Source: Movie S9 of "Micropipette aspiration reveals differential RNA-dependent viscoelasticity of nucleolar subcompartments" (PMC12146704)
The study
The authors use micropipette aspiration, which applies a known suction to a droplet and tracks the length drawn into a glass pipette, to measure the mechanics of nucleolar subcompartments inside isolated nuclei of Xenopus laevis oocytes, and test what RNA contributes.

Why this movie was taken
It is part of the RNA degradation experiments. The nucleus was isolated into mineral oil and injected with RNase A; imaging began about 10 min or more after injection. Green is FIB1-eGFP, marking the dense fibrillar component (DFC, inner); magenta is NPM1-RFP, marking the granular component (GC, outer). The grey transmitted-light (DIC) image shows the pipette, entering from the top; its glass can look slightly green from adsorbed FIB1-eGFP. In these tests suction is applied in one step and later turned off; the pressure and switching time for this movie are not stated. Confocal, about 2 s per frame; the printed clock (apparently min:s) runs from 00:00 to 08:22. Scale bar 3 µm.

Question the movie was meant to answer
How do the DFC and GC of an RNase-treated nucleolus respond over time to suction by the pipette?

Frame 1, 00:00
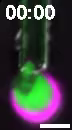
The nucleolus is a layered condensate that builds ribosomes. Pre-rRNA is transcribed at the border between the fibrillar centres (unlabelled here) and the DFC, where fibrillarin helps modify it, and it then moves out through the NPM1-rich GC as subunits assemble. In the frog oocyte, hundreds of extrachromosomal nucleoli float in the nucleus, so one can be held and pulled intact. RNA is both the product and a multivalent binding partner for the proteins of both layers. After RNase A, suction asks whether each layer still resists like an elastic or very viscous network, or flows in like a liquid.

This nucleolus, about 5 µm across, still keeps its two phases despite at least 10 minutes of RNase: one large, rounded FIB1 core sits inside an NPM1 shell. In the study's untreated nucleoli (Movies S1, S5), several smaller DFCs, many with FIB1-poor interiors, are embedded in a thick GC. The single large core here therefore suggests that DFCs have merged after RNase, although the merging was not filmed for this nucleolus. The GC is thickest on the far side and missing at the pipette mouth, so the DFC meets the glass almost directly, and a small FIB1-positive tongue already sits in the opening. FIB1 signal runs continuously from core to tongue. A FIB1-poor pocket beside it may be a fibrillar centre, a nucleoplasm-filled cavity or shading by the glass. The bore above is empty of nucleolar material, so aspiration has barely begun, if suction is on at all.

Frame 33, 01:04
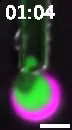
The DFC is creeping into the pipette while the GC stays outside, so suction is probably on, though weak or only just enough to overcome surface tension. The FIB1 tongue gains roughly half a micrometre, most of it in the first 10 to 20 s, then almost stalls. Its tip swells into a rounded bulb on a narrower neck, as surface tension would shape a liquid-like protrusion. Early movement followed by a near-stall could also mean an elastic limit, or poor supply through the neck. The tongue is still only about as long as it is wide, so its length is not yet a clean measure of viscosity.

The DFC link to the core thins at the same time: FIB1 signal in the neck falls by about half, while the core dims by less than a tenth, so bleaching alone does not explain it. The FIB1-poor region now lies between bulb and core, and the remaining link is thin or partly hidden by the glass rim. The main core and its NPM1 shell stay round and shift only slightly toward the mouth, and no NPM1 signal enters with the tongue. The two phases therefore remain unmixed under load.

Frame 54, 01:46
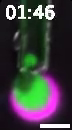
The DFC is still being drawn in while its bulb rounds up inside the pipette. Its tip advances about 0.25 µm in 42 s, roughly 0.3 µm/min, so the near-stall before 01:04 was not an elastic limit. The rear of the bulb moves inward by a similar amount, and the bulb turns from a droplet on a visible neck into a near-sphere about 1.2 to 1.3 µm across, while FIB1 signal in the neck fades further. This favours liquid-like DFC, with surface tension reshaping it over tens of seconds, over a stretched elastic tongue that has reached its limit.

A small droplet has a higher internal pressure than the larger core, so a freely connected bulb should drain back once unloaded. Its continued advance suggests that suction slightly exceeds that pressure; a nearly severed neck or adhesion to the glass could also keep it in place. A link outside the focal plane remains possible, so pinch-off is not established.

The core and GC shell keep their arrangement, and NPM1 still does not clearly enter the bore, so this interval says nothing yet about GC viscosity.

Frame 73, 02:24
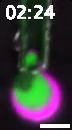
The GC is probably starting to enter the pipette, the first sign that NPM1 material yields to the load. Faint NPM1 signal builds at the rim beside the thicker part of the shell, then reaches along the flank of the DFC bulb. From about 02:16 to 02:18 a weak NPM1 fringe also caps the bulb's tip, and it is still there at 02:24. The fringe is thin and dim, and the glass shifts slightly sideways in the same few seconds, so a changed view could have revealed a coat already present; a small channel offset or out-of-focus light could also contribute.

If real, it suggests that GC is being drawn between bulb and glass and is spreading over the DFC. Surface tension would favour such wetting, rebuilding the usual order of DFC inside and GC outside within the bore. The DFC tip advances by less than 0.1 µm, while the bulb's rear draws in by about 0.2 µm and the neck fades a little more. The bulb therefore shortens to about 1.1 µm instead of lengthening, as expected of a droplet pulling in its tail while little new DFC arrives. The pause at the tip fits poor supply through the thinned neck, though suction barely exceeding surface tension could also explain it.

The core stays round, and the two phases remain unmixed.

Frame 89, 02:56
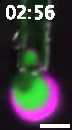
The nucleolus is close to mechanical balance over these 32 s, with at most a very slow creep inward. The DFC bulb's tip gains no more than about 0.1 µm relative to the rim, within the reading error. The bulb stays compact and separated from the core by a FIB1-poor gap, with no visible drain-back and no refilling of the neck. That again points to a weak or severed DFC link, with suction or adhesion to the glass holding the bulb in place.

The faint NPM1 fringe persists over the bulb's tip, and weak signal remains at the rim beside the thick part of the shell. Persistence makes a thin GC coat more likely than flicker, but the fringe does not clearly thicken, so bulk GC is not yet pouring in. GC supply is probably limited by the narrow gap beside the bulb, by GC viscosity, or by suction barely exceeding surface tension; this interval cannot separate them. Outside, the core and shell remain round and unmixed.

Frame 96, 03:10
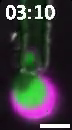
The nucleolus holds its near-balance until about 03:08: the DFC bulb neither advances nor drains back, and its faint NPM1 cap persists without clearly thickening. Over these 12 s, neither layer shows measurable flow under the load.

At 03:10 the bulb abruptly looks narrower (about 1.3 to 1 µm) and dimmer, and the core and shell also look slightly smaller and softer. The glass changes appearance in the same 2 s step, so a focus shift is the likeliest cause, not sudden DFC loss or dissolution. A pressure change that jolted the pipette or nucleolus is also possible, and later frames are needed to decide.

In this view, weak NPM1 signal extends more diffusely above and beside the shrunken FIB1 profile. An off-centre slice through a GC-coated bulb would look like this, which modestly supports the thin coat proposed earlier, but fresh GC entry cannot be excluded. FIB1 and NPM1 remain in separate phases.

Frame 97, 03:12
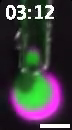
The nucleolus was not remodelled at 03:10: within 2 s the DFC bulb is back to about 1.3 µm across and its earlier brightness, and the core and GC shell regain their size and sharp edges. Regaining that width by flow would mean roughly doubling the bulb's volume in one frame, through a neck that still shows little FIB1 signal. The glass sharpens and shifts in the same step, so a brief focus or position jolt explains both changes, and DFC loss or dissolution can be dropped.

The bulb and core keep their places relative to the rim, so the jolt neither dislodged the bulb nor started measurable flow. NPM1 is again a thin, faint cap over the bulb's tip, with weak signal at the rim beside the thick shell. The more diffuse NPM1 at 03:10 was therefore probably an off-centre view, not fresh GC entry. The near-balance continues, with the two phases unmixed, and this step adds nothing about the viscosity of either layer.

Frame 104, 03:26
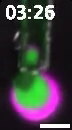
The nucleolus is still close to balance, with at most a slow creep of DFC and its coat. The FIB1 tip and the NPM1 front each gain no more than about 0.1 µm relative to the rim over these 14 s. The DFC bulb becomes marginally narrower and longer, mainly after 03:20; mild stretching of a deformable droplet would do this, but the change is close to the reading error and a small tilt or focus change could look similar.

The GC coat on the bulb is a little clearer than before 03:10, and on the thick-shell side it now curves from the tip onto the upper flank. This appears together with the shift of the glass at 03:12 and then stays steady, so it may be a better view of existing GC. NPM1 signal at the rim beside the thick shell is no stronger than earlier, so no new inflow at the mouth is resolved.

The FIB1 core does not visibly refill the neck. Both phases remain unmixed, and the movement is too small to yield a viscosity.

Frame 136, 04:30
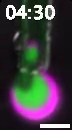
The GC is now flowing into the pipette, slowly but more convincingly than before, and collecting ahead of a DFC bulb that is itself advancing. The NPM1 cap grows from a faint fringe into a distinct crescent, mostly by about 04:08, and then changes little. Its leading edge advances roughly 0.4 µm, and the FIB1 tip about 0.3 µm, so the cap thickens by only 0.1 to 0.2 µm. A fixed channel offset would not thicken this way, so the earlier doubt about the cap being real is now weak.

The crescent reaches down the bulb's flank on the side of the thick shell, and NPM1 signal at the rim there strengthens from about 03:50. GC is therefore probably creeping along that wall and wetting over the bulb, although no continuous stream is resolved. GC gaining on DFC without blending fits liquid-like layers that stay immiscible despite RNase. The bulb's rear also moves inward by about 0.2 µm and tapers toward the rim with faint FIB1 signal, perhaps from drag or a thin residual neck. FIB1 in the bore increases somewhat once fading of the core is allowed for, which suggests that a little DFC is still arriving. Unknown pressure still prevents a viscosity estimate.

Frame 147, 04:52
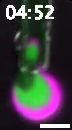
The aspirated material is still creeping inward, with the DFC bulb and its GC cap advancing together. The NPM1 front gains roughly 0.3 µm relative to the rim and the FIB1 tip about 0.2 µm, so any thickening of the cap is at the limit of what can be read. The coated bulb probably moves largely as one compound droplet, pulled by suction or pushed by material entering behind it. Its rear advances by only about 0.1 µm, however, and FIB1 signal still tapers back toward the rim, which could mark a residual neck.

The advance is slight until 04:44. Most of it appears between 04:46 and 04:52, when the bulb and cap also brighten and the glass changes appearance, so a focus shift probably exaggerates that step, and it is not good evidence of a sudden yield.

NPM1 signal persists at the rim beside the thick shell, and the cap becomes brighter toward that side, consistent with supply along that wall. The core and shell stay round, and the phases remain unmixed.

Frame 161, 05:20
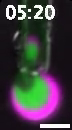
The GC and DFC creep inward together inside the pipette, each by only about 0.1 µm over 28 s. Both tips nearly stall until about 05:10 and then move on slightly. The NPM1 cap keeps its thickness of about 1 µm, so GC is not measurably gaining on DFC in this interval.

The clearer change is in the cap's shape, which goes from a lopsided crescent, brightest toward the thick-shell side, to a more even dome over the FIB1 bulb. This suggests GC that arrives along that wall and is then rounded by surface tension. NPM1 signal persists at the rim there, though the stream itself remains unresolved. A slight tilt could add to the apparent evening-out.

The bulb stays elongated, with weak FIB1 signal trailing toward the mouth, so drag or a residual neck both remain possible. The outer core and shell stay round and unmixed, with no measurable loss of volume for so small an inflow.

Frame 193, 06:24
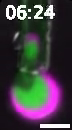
The GC and DFC continue to creep into the pipette together, more slowly than over most of the preceding two minutes. Over 64 s the NPM1 front gains about 0.25 µm and the FIB1 tip about 0.2 µm relative to the rim, near 0.2 µm/min. The DFC is therefore not left behind, and the cap thickens by 0.05 µm at most, within reading error. The bulb's rear follows by only about 0.1 µm, so the DFC column is slowly lengthening at nearly constant width, to about 1.5 µm.

The cap is now a fuller dome, and NPM1 signal still marks the rim beside the thick shell. Continued seepage of GC along that wall remains the likeliest supply, although no continuous stream is resolved. The slow pace suggests a narrow feed or suction only slightly above surface tension; the viscosity of either layer could also limit it.

Faint FIB1 signal still trails toward the mouth without a clear refill of the neck. The lengthening could mean that a little DFC still enters through a thin link, or that the bulb is being drawn out. The cap, bulb, outer core and shell stay unmixed, so RNase-treated GC and DFC remain distinct phases while both move.

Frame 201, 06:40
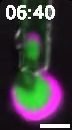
The aspirated layers stay near balance until about 06:38, with neither the GC front nor the DFC tip moving measurably relative to the rim. The slowdown noted up to 06:24 has therefore become a near-stall, consistent with a restricted feed or suction barely exceeding surface tension.

At 06:40 the cap and bulb brighten and sharpen within one 2 s step, together with the glass and outer core. A focus or position shift is the likeliest cause, so the apparent advance of about 0.1 µm is not evidence of a yield or a GC surge; a pressure change cannot be excluded from one frame.

The sharper view shows NPM1 continuing from the cap down the bulb's flank on the thick-shell side, supporting GC wetting along that wall. The bulb's rear now ends more abruptly, so some of the earlier FIB1 tail was probably out-of-focus light. Faint FIB1 signal in the pocket below the mouth still leaves a thin DFC link possible. The phases remain unmixed.

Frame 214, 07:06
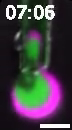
The GC and DFC are creeping into the pipette again after the pause up to 06:38. Over 26 s the GC front gains about 0.2 µm relative to the rim and the DFC tip about 0.1 µm, a rate of a few tenths of a micrometre per minute. Both readings are small, but they build up gradually over many frames after the shift at 06:40, so they are not part of that jump. The sharper appearance at 06:40 was not followed by any surge, which argues against a yield or a large rise in suction then.

The more informative change is at the mouth. From about 06:52, weak NPM1 signal reaches from the thick shell past the rim toward the bulb's flank, and it persists to 07:06. This strengthens the case for a thin GC film feeding the cap along that wall, and such a narrow path would explain the slow filling, although GC viscosity could also limit it. The cap becomes rounder and leans toward that side by 07:06, while the DFC bulb's rear tapers again, perhaps from drag or a small tilt. FIB1 does not visibly refill the neck, and the phases stay unmixed.

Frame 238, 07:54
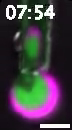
The GC and DFC keep creeping into the pipette together, so the pause before 06:40 was not a final mechanical balance. Over 48 s the NPM1 front gains about 0.3 µm relative to the rim and the FIB1 tip 0.2 to 0.3 µm. The advance is spread across the interval, with the clearest gain by 07:30, and the glass barely moves, so a focus shift alone is unlikely to explain it.

The DFC bulb's rear does not follow: it stays where it was relative to the mouth, so the FIB1 column lengthens from about 1.7 to 1.9 µm and narrows slightly. The total FIB1 signal in the bore hardly changes once fading of the core is allowed for. The DFC is therefore mainly being drawn out here, not travelling as a rigid unit, perhaps because a thin neck or adhesion to the glass holds its rear. Weak NPM1 signal persists at the rim and, around 07:30 to 07:38, along the bulb's flank, so GC creeping along that wall is the likeliest supply, although the material behind the bulb is unresolved. Continued flow without an elastic limit fits slow, supply-limited liquid motion, but an unreported pressure change remains possible. Both phases stay unmixed.

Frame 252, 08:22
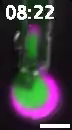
The GC and DFC keep creeping into the pipette together at about the same pace as before, and the movie ends without a plateau or recoil. Over 28 s the NPM1 front and the FIB1 tip each gain about 0.1 to 0.2 µm relative to the rim, with slightly more in the last two frames. The cap keeps roughly the same thickness, and the DFC column is now about 2 µm long, with its rear almost stationary. NPM1 signal still bridges the rim beside the thick shell, the likeliest GC supply, while FIB1 does not clearly refill the neck.

The narrower bulb, blunter cap and wider FIB1-poor pocket appear only in the last two frames, as the glass and background also change, so an altered view is likelier than sudden stretching or DFC loss.

Overall, after RNase both layers deform and creep for minutes yet stay immiscible, and the GC ends up wetting the DFC inside the bore. This favours slow liquid-like flow over a purely elastic response. Without a visible release or known pressure, and with no untreated nucleolus at matched suction, the movie cannot show how far RNase changed viscosity.

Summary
The nucleolus is a layered condensate: the FIB1-rich DFC, where pre-rRNA is processed early, sits inside the NPM1-rich GC, where ribosomal subunits mature. RNA helps hold both together; in human cells, entangled nascent rRNA behaves like a partly solid, viscoelastic gel (PMC11089468). After RNase A, this nucleolus keeps one rounded DFC core in a GC shell, and the core meets the pipette almost directly. At 00:00 a DFC tongue is already in the mouth. It advances and rounds into a bulb by 01:46 while its neck fades. Faint NPM1 appears over the bulb from about 02:16 and becomes a distinct GC cap by 04:08–04:30. GC and DFC then creep inward until 08:22.

From 00:00 to 08:22 the DFC tip moves roughly 2.5 µm, just under 0.3 µm/min. From 03:12 the GC front moves faster, about 0.4 µm/min, so the cap thickens from about 0.7 to 1.2 µm. Two slower spells stand out, 01:50–03:10 (below 0.1 µm/min) and 05:20–06:38 (about 0.15 µm/min), and the pace recovers after each. The phases never visibly mix. Brief changes at 03:10 and 06:40 were probably focus or position shifts.

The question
Partly answered. Both layers keep entering the pipette for minutes under presumed suction, without reaching a plateau (02:56, 04:30, 06:24, 08:22). The DFC enters first. The GC arrives later, passes it and caps it, which favours slow, liquid-like flow of two immiscible phases over a purely elastic response. A viscoelastic component is not excluded. The movie gives no viscosity for either layer: the pressure is unknown, GC supply may be limited at the rim, and the two layers move largely together. No release is visible here.

Companion movies help, though none states its pressure. In untreated Movie S5 the DFC is drawn into a pointed thread that makes most of its advance in about 2.5 min and then nearly stops; here it stays blunt and keeps going. In Movie S8 an RNase-treated nucleolus flows back out of a pipette, its front moving about 10 µm in the first minute. The slow creep here may therefore reflect weak net suction or a restricted feed more than high viscosity. How far RNA loss changed the mechanics still needs matched pressures.

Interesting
1. GC wets DFC inside the bore, restoring DFC-inside, GC-outside order at the tip. Interfacial tensions may therefore still favour layering after RNase. A GC cap and sheath also surround the DFC in Movie S8. The cap is fairly certain; its cause is less so. Test: aspirate with and without RNase, measure contact angles, and stain residual RNA.

2. The aspirated DFC lengthens from about 1.1 µm (02:56) to 2 µm (08:22) at nearly constant width, about 1.2 µm, and its total FIB1 signal rises by roughly half or more after allowing for fading of the core. DFC is therefore probably still arriving through a link too thin or out of focus to see, which weakens the severed-neck idea, although around 07:06–07:54 the column mainly stretches. Moderate confidence; tilt and out-of-focus light could contribute. Test: z-stacks, and bleach the outer core to see whether bleached DFC enters the bulb.

3. A FIB1-poor pocket beside the mouth persists throughout, shrinking slightly if anything, while the GC shell stays missing there. It could be a fibrillar centre, like the FIB1-poor interiors of untreated DFCs in Movies S1 and S5, a nucleoplasm-filled cavity or shading by the glass. Low confidence. Test: label an RNA polymerase I subunit, add an inert nucleoplasmic dye, and image after withdrawing the pipette.

